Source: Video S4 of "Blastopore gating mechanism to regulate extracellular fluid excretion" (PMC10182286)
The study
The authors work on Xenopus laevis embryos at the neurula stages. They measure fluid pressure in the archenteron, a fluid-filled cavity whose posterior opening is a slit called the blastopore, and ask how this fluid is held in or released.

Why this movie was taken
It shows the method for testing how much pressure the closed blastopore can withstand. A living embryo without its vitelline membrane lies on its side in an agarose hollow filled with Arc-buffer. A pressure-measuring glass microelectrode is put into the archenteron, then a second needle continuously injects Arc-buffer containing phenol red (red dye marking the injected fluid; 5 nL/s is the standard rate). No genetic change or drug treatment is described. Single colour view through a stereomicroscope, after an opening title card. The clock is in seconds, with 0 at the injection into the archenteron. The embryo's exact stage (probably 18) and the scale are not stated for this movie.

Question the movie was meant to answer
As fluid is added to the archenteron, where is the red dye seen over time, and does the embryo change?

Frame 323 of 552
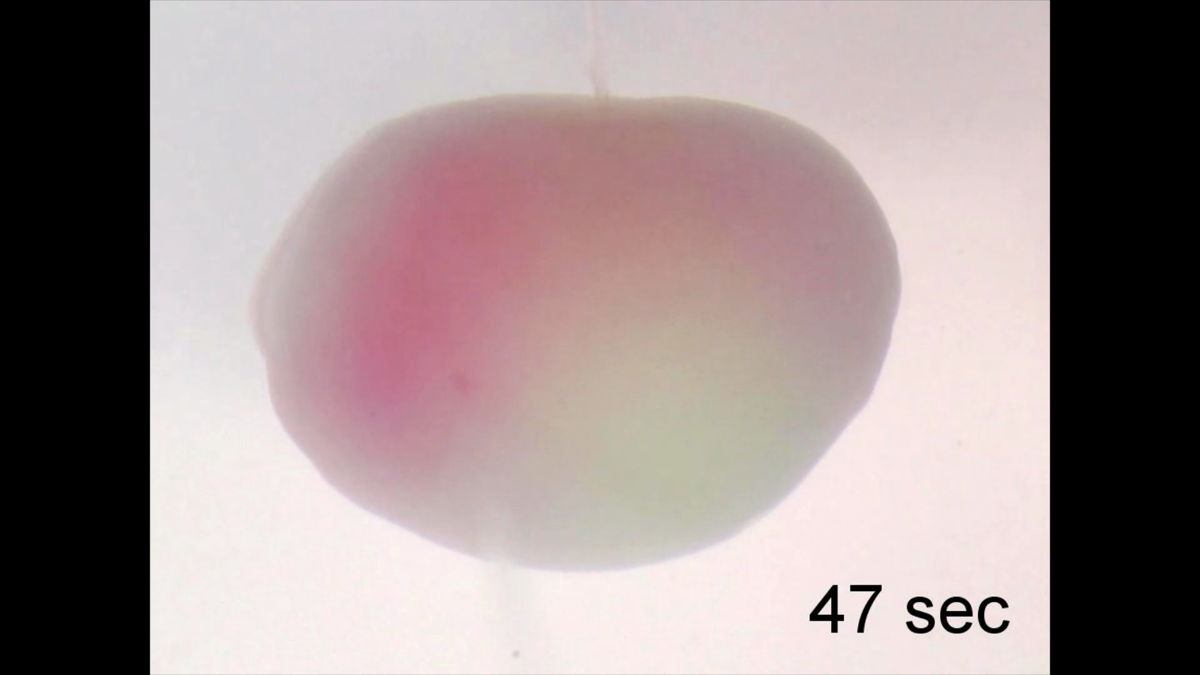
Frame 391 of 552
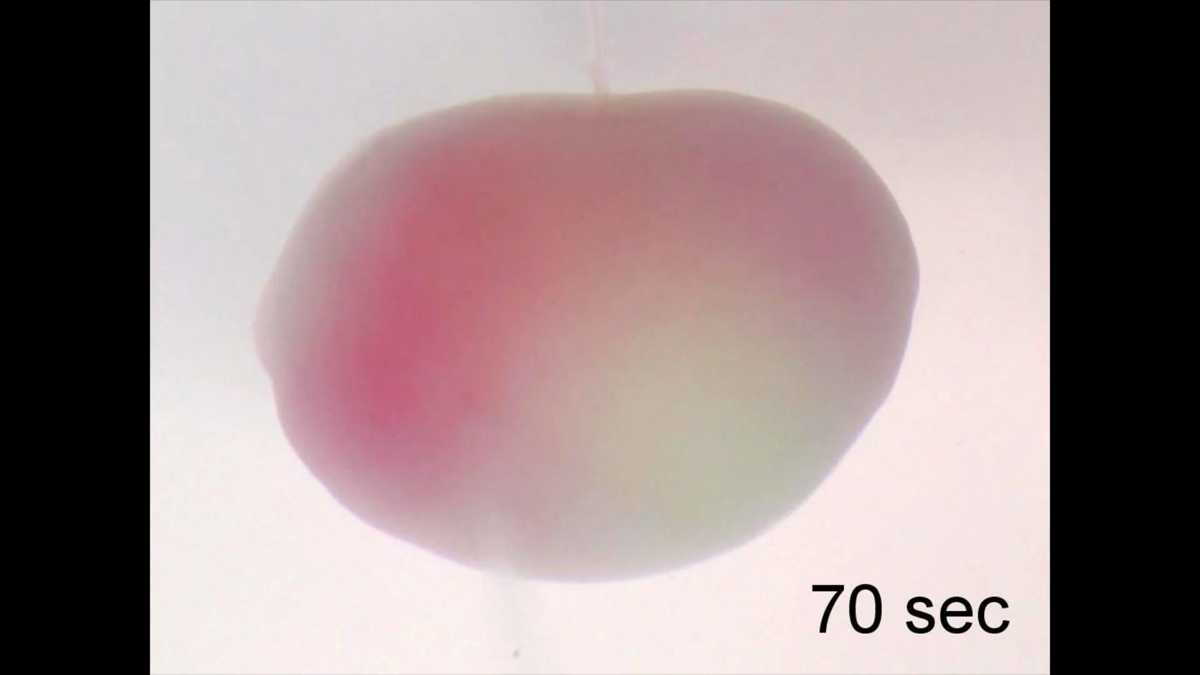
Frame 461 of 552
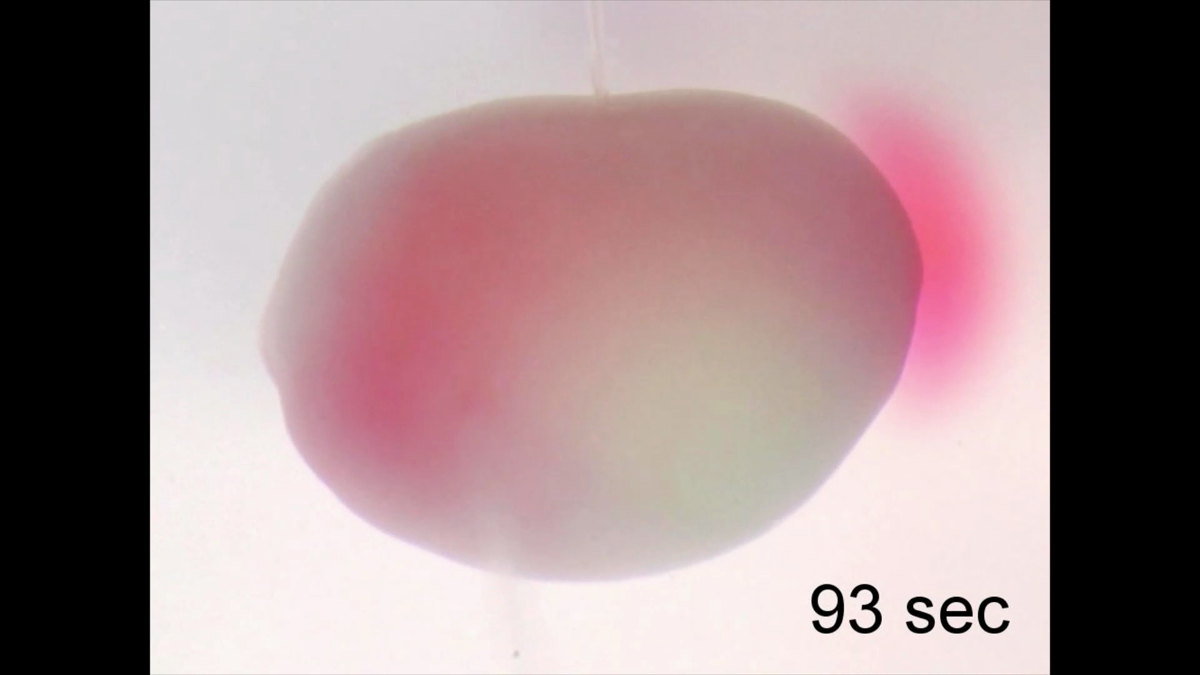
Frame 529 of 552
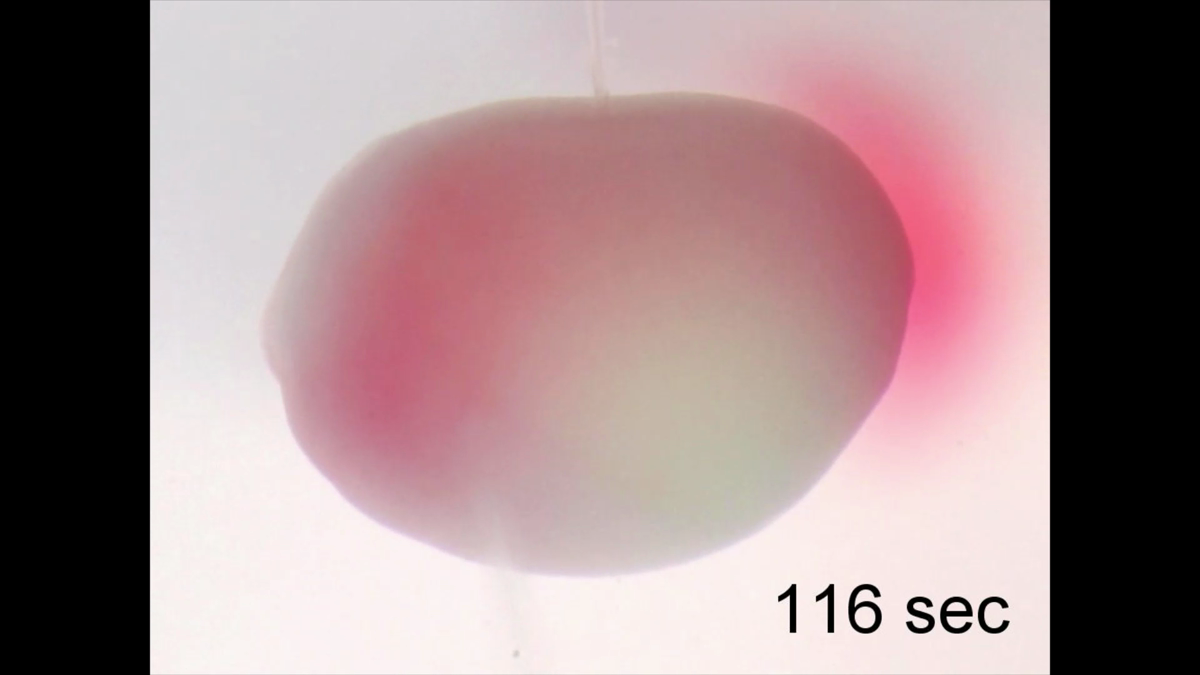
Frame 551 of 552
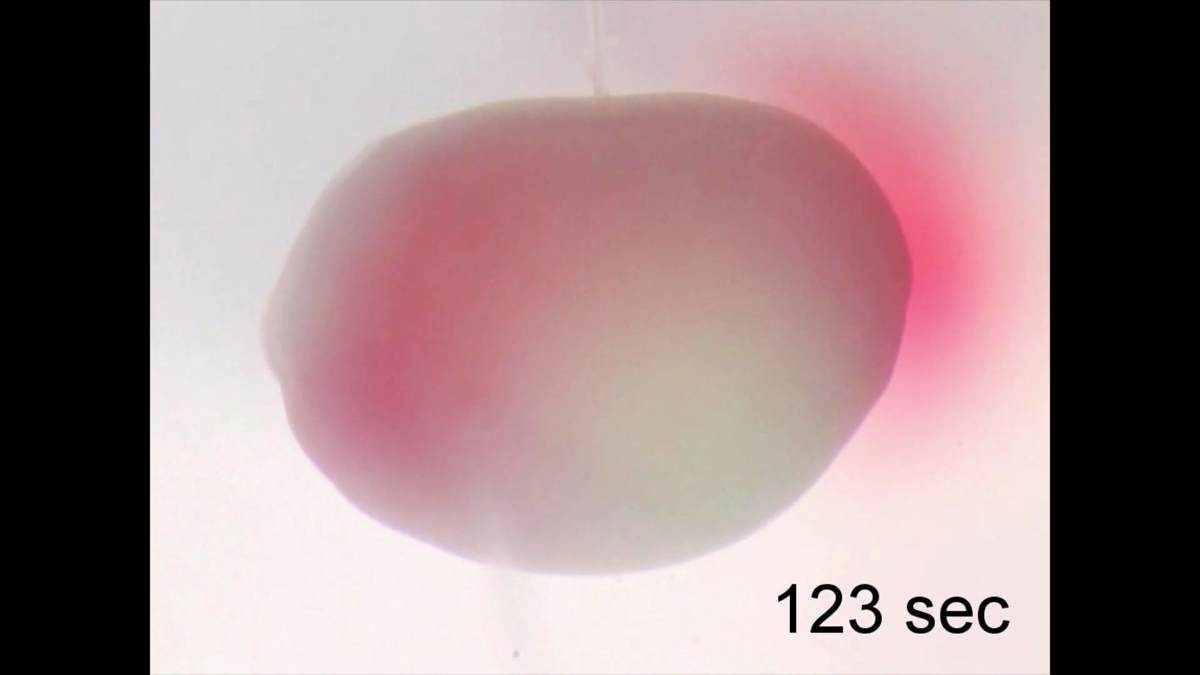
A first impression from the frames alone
Escaping phenol red changes hue: the first fluid out looks more alkaline than later fluid. Seen: the first dilute dye outside (77-82 s) is clearly toward magenta. From about 87-93 s the core turns redder, and by 113-123 s even the thin outer plume is salmon-red. At 92-97 s one plume holds both hues, redder dorsally and more magenta ventrally. Known: phenol red is a pH indicator that shifts toward magenta as pH rises, and some amphibian embryonic cavity fluids are reported to be alkaline. Inference: the first fluid out may be resident archenteron fluid, or injected buffer mixed with it, followed by less modified injected buffer. If so, the dye records fluid chemistry and displacement order as well as location. Path length alone explains this poorly, because thin plume regions differ in hue between early and late times. Camera white balance, or dye re-equilibrating in the bath, remains possible.

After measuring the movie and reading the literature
Dye leaving the embryo turns magenta to red
In one filmed frog embryo, pH-sensitive dye forced out of the gut cavity is magenta at first and redder later even at equal dye density, so its chemical state probably changes, but whether the embryo's own fluid is alkaline is untested.

What cannot be said comes first. There is no pH calibration, no stated pH of the dye buffer, no archenteron pH, and no pH-insensitive dye control. The count is one embryo and one release. The one test of displacement order that the movie allows, a red front moving outward from the pore, was not seen.

The colour change itself is sound. In Video S4, buffer with phenol red is pumped into the archenteron until the blastopore leaks at about 74 s. Phenol red is more magenta when basic and more yellow-red when acid. Among plume pixels of equal green density (0.2-0.3) the blue/green absorbance ratio climbs from 0.35 at frame 418 to 0.75 at frame 550. Raw pixels with the same green and red values lose blue, 193 to 163. Background steps are small and grey, the plume does not scatter red light, and simulated plumes of constant hue passed through colour blur keep their hue. A change in the dye's protonation is the natural reading.

Its cause is open. I favour, at about 45%, alkaline resident fluid leaving first, then more injected buffer. For it: the earliest effluent is the most magenta; dorsal fluid is redder than ventral fluid in the same frame at the same distance (0.62 and 0.44 at frame 460); anterior cavity dye reddens before release, and later at equal density.

Against it: the rim, which should be the oldest fluid, is redder than the core, and this is not a blur artefact. Dorsally and at the pore, near and far fluid redden together. Ventral fluid by the surface is less red than farther out in 10 of 10 frames. The posterior cavity, the fluid about to leave, shows a flat hue before release, and the dorsal cavity does not redden further afterwards. Slow acidification of the dye in the bath, HEPES pH 7.4 diluted about tenfold, fits several of these and may be the main cause (about 27%). Cell leakage or tissue buffering caused by the injection is also possible. The late salmon rim, one of the first reader's arguments, should be dropped.

Video S7, the only other phenol-red movie, does not decide it.

The source treats the dye as a tracer, plotting one intensity for this experiment (Fig. S3E) and matching buffers by resistance (Fig. S2C). The nearest other paper opened is on an alkali-sensing receptor in Xenopus development (PMC9409083); it gives no cavity pH in the passages read. A pH microelectrode, dye standards at known pH, and a pH-insensitive dye would settle it.

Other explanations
1. Bath re-equilibration: expelled dye gradually becomes more acidic in a weakly buffered bath. For: red rim, near-synchronous reddening at all distances, ventral reddening at constant OD, ventral near-surface fluid least red. Against: dorsal fluid at the surface, continually renewed, is redder than the slower-changing ventral fluid at equal distance. Sole or main cause about 27%.
2. pH effect of the procedure: leakage from stretched or punctured cells, or tissue buffering during the 74 s wait, not native alkalinity. Same colours; cannot be separated. About 13%.
3. Optical: layered light paths, coloured light from the reddening embryo, or non-linear camera colour mixing. Matched OD, raw colours and synthetic blur speak against; light from the embryo was not modelled. About 10%.
4. Alkaline bath turning thin early dye magenta: the most diluted rim should then be most magenta, and is the reverse. About 3%.
5. White balance or exposure: steps are grey and the drift continues at flat gain. About 2%.

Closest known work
PMC10182286 (source, opened): same movie; dye used for location and timing, buffer matched by resistance; no pH or hue in what I read.
PMC9409083 (opened, passages), nearest other paper: Xenopus embryos express IRR, an alkaline-medium sensor; knockdown delay at pH 7.2 is absent at pH 8.5. Same: extracellular alkalinity may matter in early embryos. Differs: medium pH was set; no cavity fluid pH in passages read.
PMC4463416 (opened, passages): predicted alkali sensing of IRR orthologues including frog; no cavity measurement.
Left as new: the matched-density hue change of phenol red leaving the blastopore in this one embryo. Ten searches found no open report of it or of archenteron pH. Older reports of alkaline amphibian cavity fluids are only a recalled lead, not opened; if right, the cause would be known in kind.

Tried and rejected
Density/path length: rejected. White balance: rejected. Scatter: rejected. Chroma blur or rounding as source of shift or red rim: rejected with synthetic plumes. My own earlier claim that reddening is supplied outward from the pore: withdrawn, the near-far test does not show it. Needle dye as colour standard: orange before injection (B/G 1.04-1.16) but OD 0.03 and drifting, unusable. Video S7: first measurement hit overlay triangles; the repeat in a clear window gave 0.72-0.87 at St.18 and 0.46-0.48 at St.20, which neither repeats nor refutes. A check background patches lay on black bars; redone in a check.

